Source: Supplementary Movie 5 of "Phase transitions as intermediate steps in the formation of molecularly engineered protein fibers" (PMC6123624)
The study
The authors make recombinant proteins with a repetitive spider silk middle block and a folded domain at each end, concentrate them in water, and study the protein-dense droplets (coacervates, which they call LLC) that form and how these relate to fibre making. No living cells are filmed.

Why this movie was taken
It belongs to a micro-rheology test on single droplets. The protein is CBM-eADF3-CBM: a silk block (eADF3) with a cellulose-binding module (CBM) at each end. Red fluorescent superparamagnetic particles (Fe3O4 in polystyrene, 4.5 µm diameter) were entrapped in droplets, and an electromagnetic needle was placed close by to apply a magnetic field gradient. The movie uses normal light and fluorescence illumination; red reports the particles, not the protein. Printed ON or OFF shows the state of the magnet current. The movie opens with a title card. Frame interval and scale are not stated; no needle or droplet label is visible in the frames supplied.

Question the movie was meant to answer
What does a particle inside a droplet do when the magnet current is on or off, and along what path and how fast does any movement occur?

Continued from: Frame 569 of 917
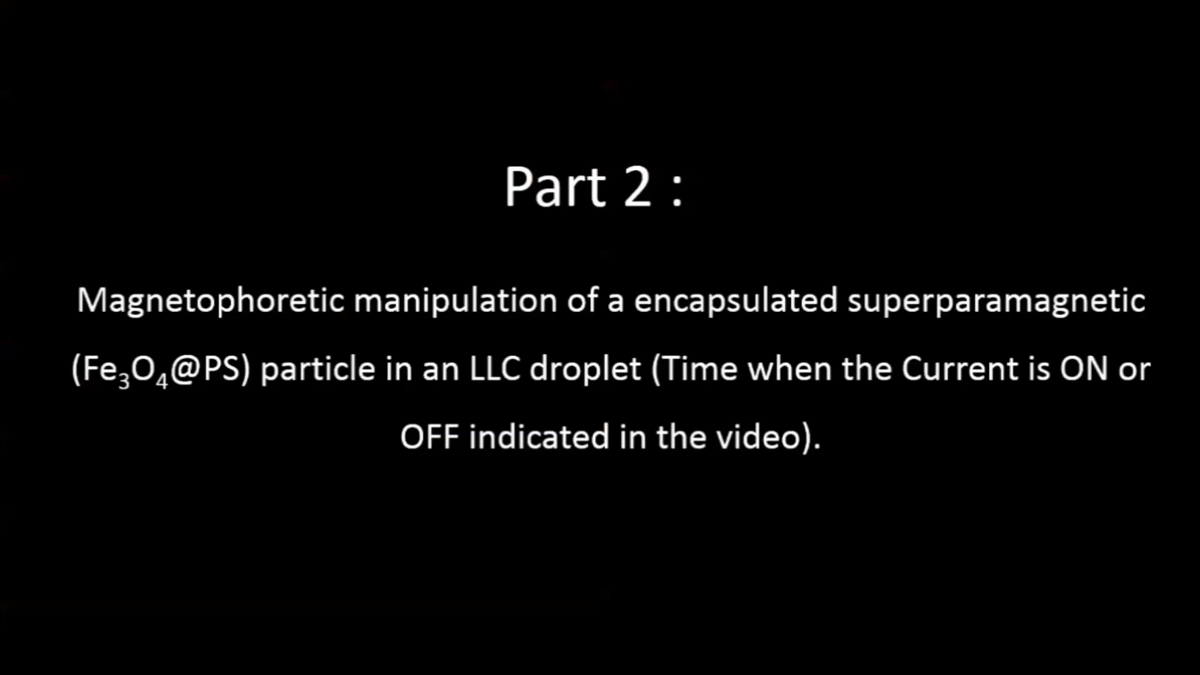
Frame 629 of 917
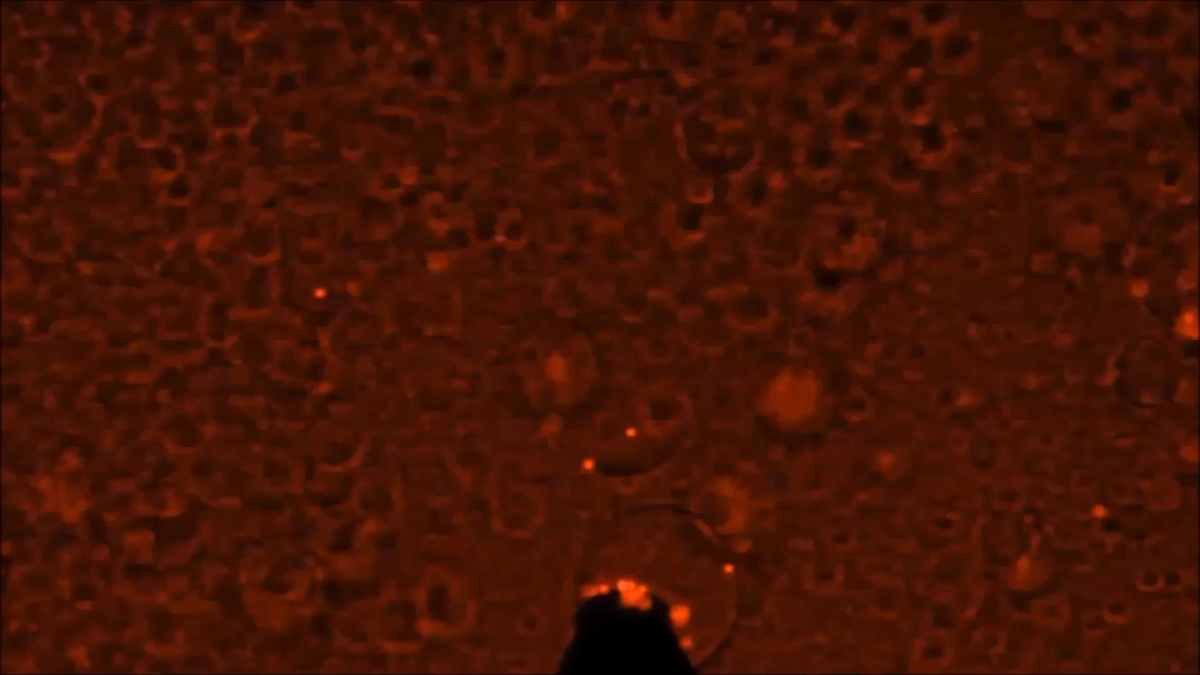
The protein is now in a different preparation or region, set up so that magnetic force can be applied to single droplets. A dark tapered tip, almost certainly the magnet needle, enters a field crowded with small droplets, and the curved outline of a large droplet surrounds or overlaps it. Particles cluster at the tip, as expected if they were drawn up the field gradient earlier, although they could simply have adhered to it. That capture was not filmed here.

Just beyond that droplet, a smaller one appears to hold a particle well inside its outline, with a second particle at or just outside its edge. The inner particle is probably the test probe, surrounded by silk chains, whereas the outer one would feel the interface or the dilute solution. Another particle sits on the rim of the large droplet, so complete encapsulation is not universal.

With no current label and only one view, no magnetic response can be read yet.

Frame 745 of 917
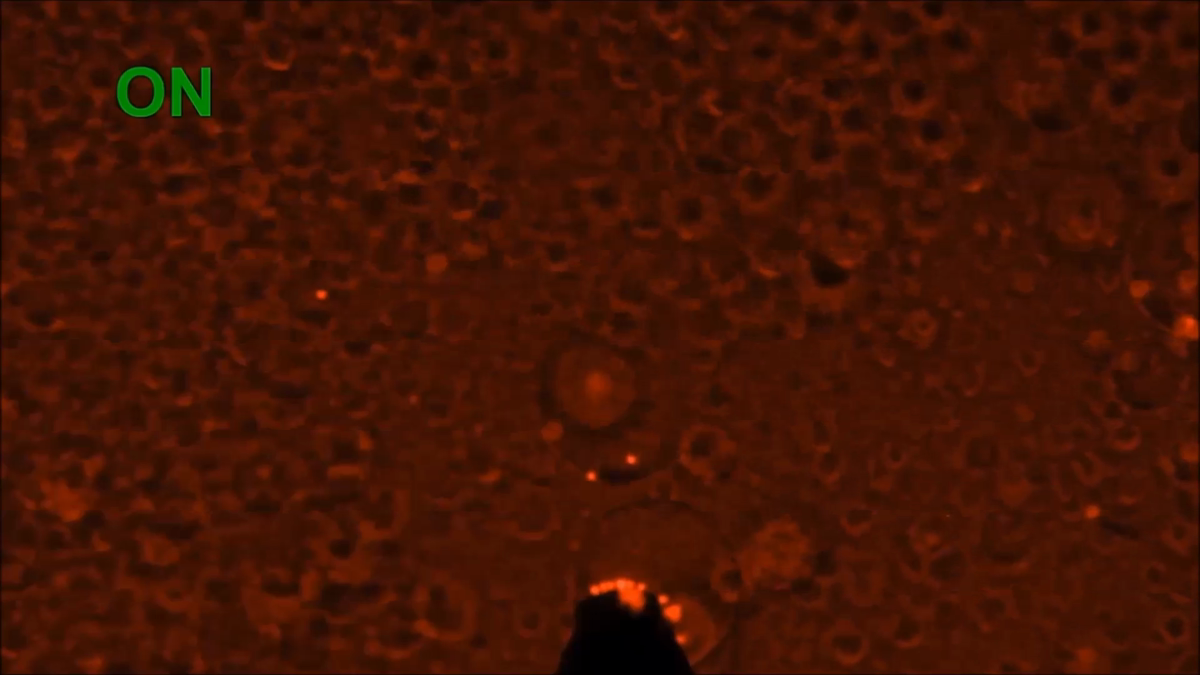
With the current on, the magnetic force pulls the encapsulated particle through the protein, so the droplet interior yields around a particle this size. The particle hardly moves before the ON label. It then travels nearly straight toward the needle tip, picking up a little speed and nearing its droplet's needle-side rim, which advances only about a quarter as far. Silk-chain contacts are probably breaking and re-forming around it; creep without a stall argues against a stiff gel, but elasticity needs a test after the current stops. The slight acceleration probably reflects the steepening gradient.

The particle at the droplet's edge behaves differently. It advances less than half as far and makes about half of that gain in the first third of the pull, then slows. That is what a particle held at the interface might do as the stretched droplet surface pulls back harder, although neighbouring droplets could also resist it.

The particle on the large droplet's rim moves inward from that rim faster and joins the cluster at the needle, so magnetic capture is now seen directly. A blurred, out-of-focus particle-bearing body was already drifting, but after ON it turns and accelerates toward the tip. Another particle-bearing droplet farther from the tip keeps its earlier drift, and a distant particle barely moves, which argues against bulk flow as the sole cause.

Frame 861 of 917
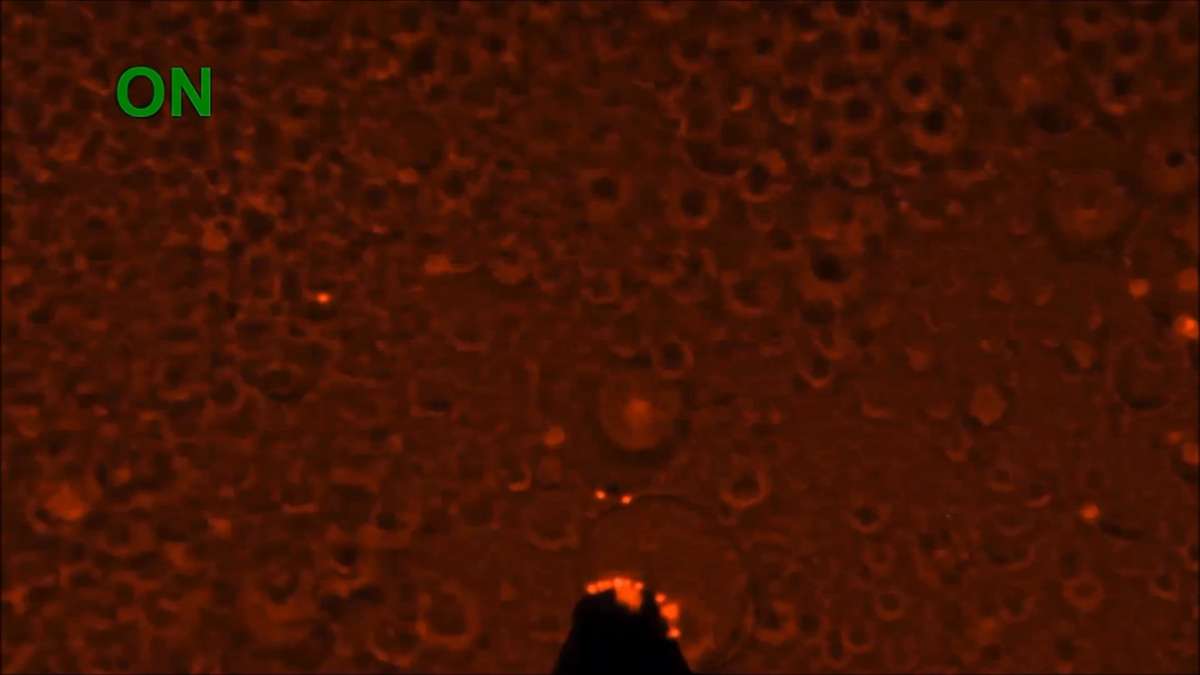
The encapsulated particle moves when the current is on and stops when it is off, as a viscous protein interior would allow. It creeps toward the needle until the current ends, then stays almost in place with no recoil, and sets off again when ON returns. The silk-chain contacts it strained have therefore probably rearranged rather than stored much elastic pull, though it is now so close to the rim that the two are hard to separate.

The particle at the droplet's edge does recoil. During OFF it springs back by about a quarter of what it gained in the first pull, quickly at first and then more slowly, and the dark rim between the two particles also retreats slightly. Interfacial tension drawing the distorted droplet back toward a sphere explains this most simply; an elastic skin or network of silk chains could do the same. Nearby out-of-focus droplets drift steadily through both states and a distant particle stays still, so neither drift nor the field of view causes the reversal.

During the second pull the inner particle starts slightly faster than it ended the first, then slows somewhat despite nearing the needle. The edge particle now advances about three-quarters as far, the rim moves along too, and the pair converges on the tip, as field lines there should. This stage therefore probably reports interfacial resistance or dragging of the whole droplet, making the earlier pull the better measure of interior viscosity.

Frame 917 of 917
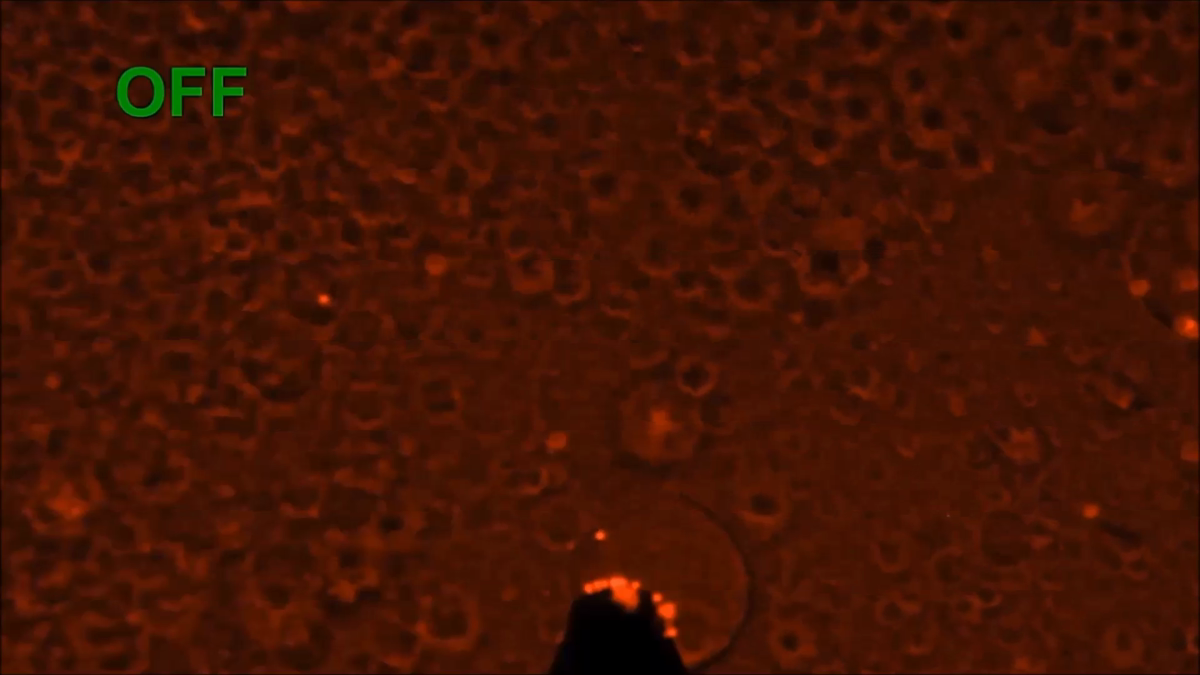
The current again controls the particles: both accelerate toward the needle, and one is captured before the pull ends. Followed step by step, the leader is the particle that began inside the droplet and the trailing one began at its edge. The leader reaches the outline of the large droplet around the needle, crosses it, and then runs about eight times faster into the cluster.

Where it crosses, that outline opens and the gap keeps widening. The pair's droplet has therefore probably fused with the needle's droplet, opening a path without an interface to push against, although the fading outlines do not prove it. The steepening gradient, with added attraction from magnetized particles at the tip, should also speed it up, so the run is not a clean measure of protein viscosity.

The trailing particle also roughly triples its speed late in the pull, then stops advancing almost at once when OFF appears, without recoil toward its old place. Little elastic stress seems to be stored this time, in contrast to its springing back in the earlier OFF; loss of the interface that held it could explain the difference. Afterward it drifts mainly sideways, opposite to its out-of-focus neighbours, so local flow as the droplets reshape is a likely cause. Without a scale or known force, viscosity itself remains unmeasured.

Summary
CBM-eADF3-CBM forms dense droplets in water. Other work attributes its assembly to weak pairing of the end domains and weak sticky contacts in the silk block [PMC9364312]. In Part 1 (about frames 119–567), droplets often touch for long periods, then merge quickly and relax to spheres. Pairs fuse around frames 169–223 and 357–369, and by 453 the products are round without rebound. Interfacial tension therefore drives a liquid, with film rupture probably limiting coarsening. The particle's host fuses near 507, keeping the particle near the rim of the merged droplet.

In Part 2 (after the card at 569), a magnet needle is in place by 629. Current ON (679–769) draws the inner particle through its droplet about four times as far as the rim moves. It stops during OFF (771–809), while the particle at the droplet's edge springs partly back, and both resume with ON (811–899). The inner particle joins the needle cluster near 897; the edge particle stops advancing when OFF returns at 901. Frame interval is unstated, so times are frame numbers.

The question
The movie answers clearly for direction and switching, partly for behaviour inside a droplet, and not for absolute speed. With current ON, the particle follows a nearly straight path to the needle tip. It gains a little speed in the first pull, slows somewhat at the rim early in the second, then runs about eight times faster after crossing the outline of the needle's droplet (about 873–897). With OFF it almost stops, without recoil. The first pull is the best evidence for motion inside protein. Later the rim moves too, and the outline opens where the pair crosses, probably by fusion, so the last run mixes a steeper gradient with a changed surrounding. Nearby droplets drift in both states. Without time, scale or force, viscosity cannot be calculated.

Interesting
First, droplets wait in contact but merge fast (119–377). A draining dilute film, perhaps stabilized by surface protein, could delay fusion. The delay is clear, its cause a guess. Compare proteins lacking CBM ends, vary salt, and time fusion of droplets held in optical traps.

Second, the particle stays off-centre and remains near the rim after its host fuses (about 507–567), while others sit on droplet edges in Part 2. Protein may wet particles incompletely, or flow may simply not have mixed this one inward. I have low confidence, because depth is unseen. Label the protein, take confocal stacks, and change the particle coating.

Third, recoil depends on place. The inner particle stays put when the current stops, but the edge particle springs back by about a quarter of its advance and the rim retreats slightly (771–809); after the outline opens, the edge particle no longer recoils (901–917). Silk chains inside may rearrange faster than the pull, while interfacial tension restores the droplet's shape. I am moderately confident, but an elastic skin could do the same and the inner particle was close to the rim. Apply short pulses to particles at the centre and at the edge of isolated, fresh and aged droplets, and test whether recoil scales with interfacial tension or grows with age before fibre formation.

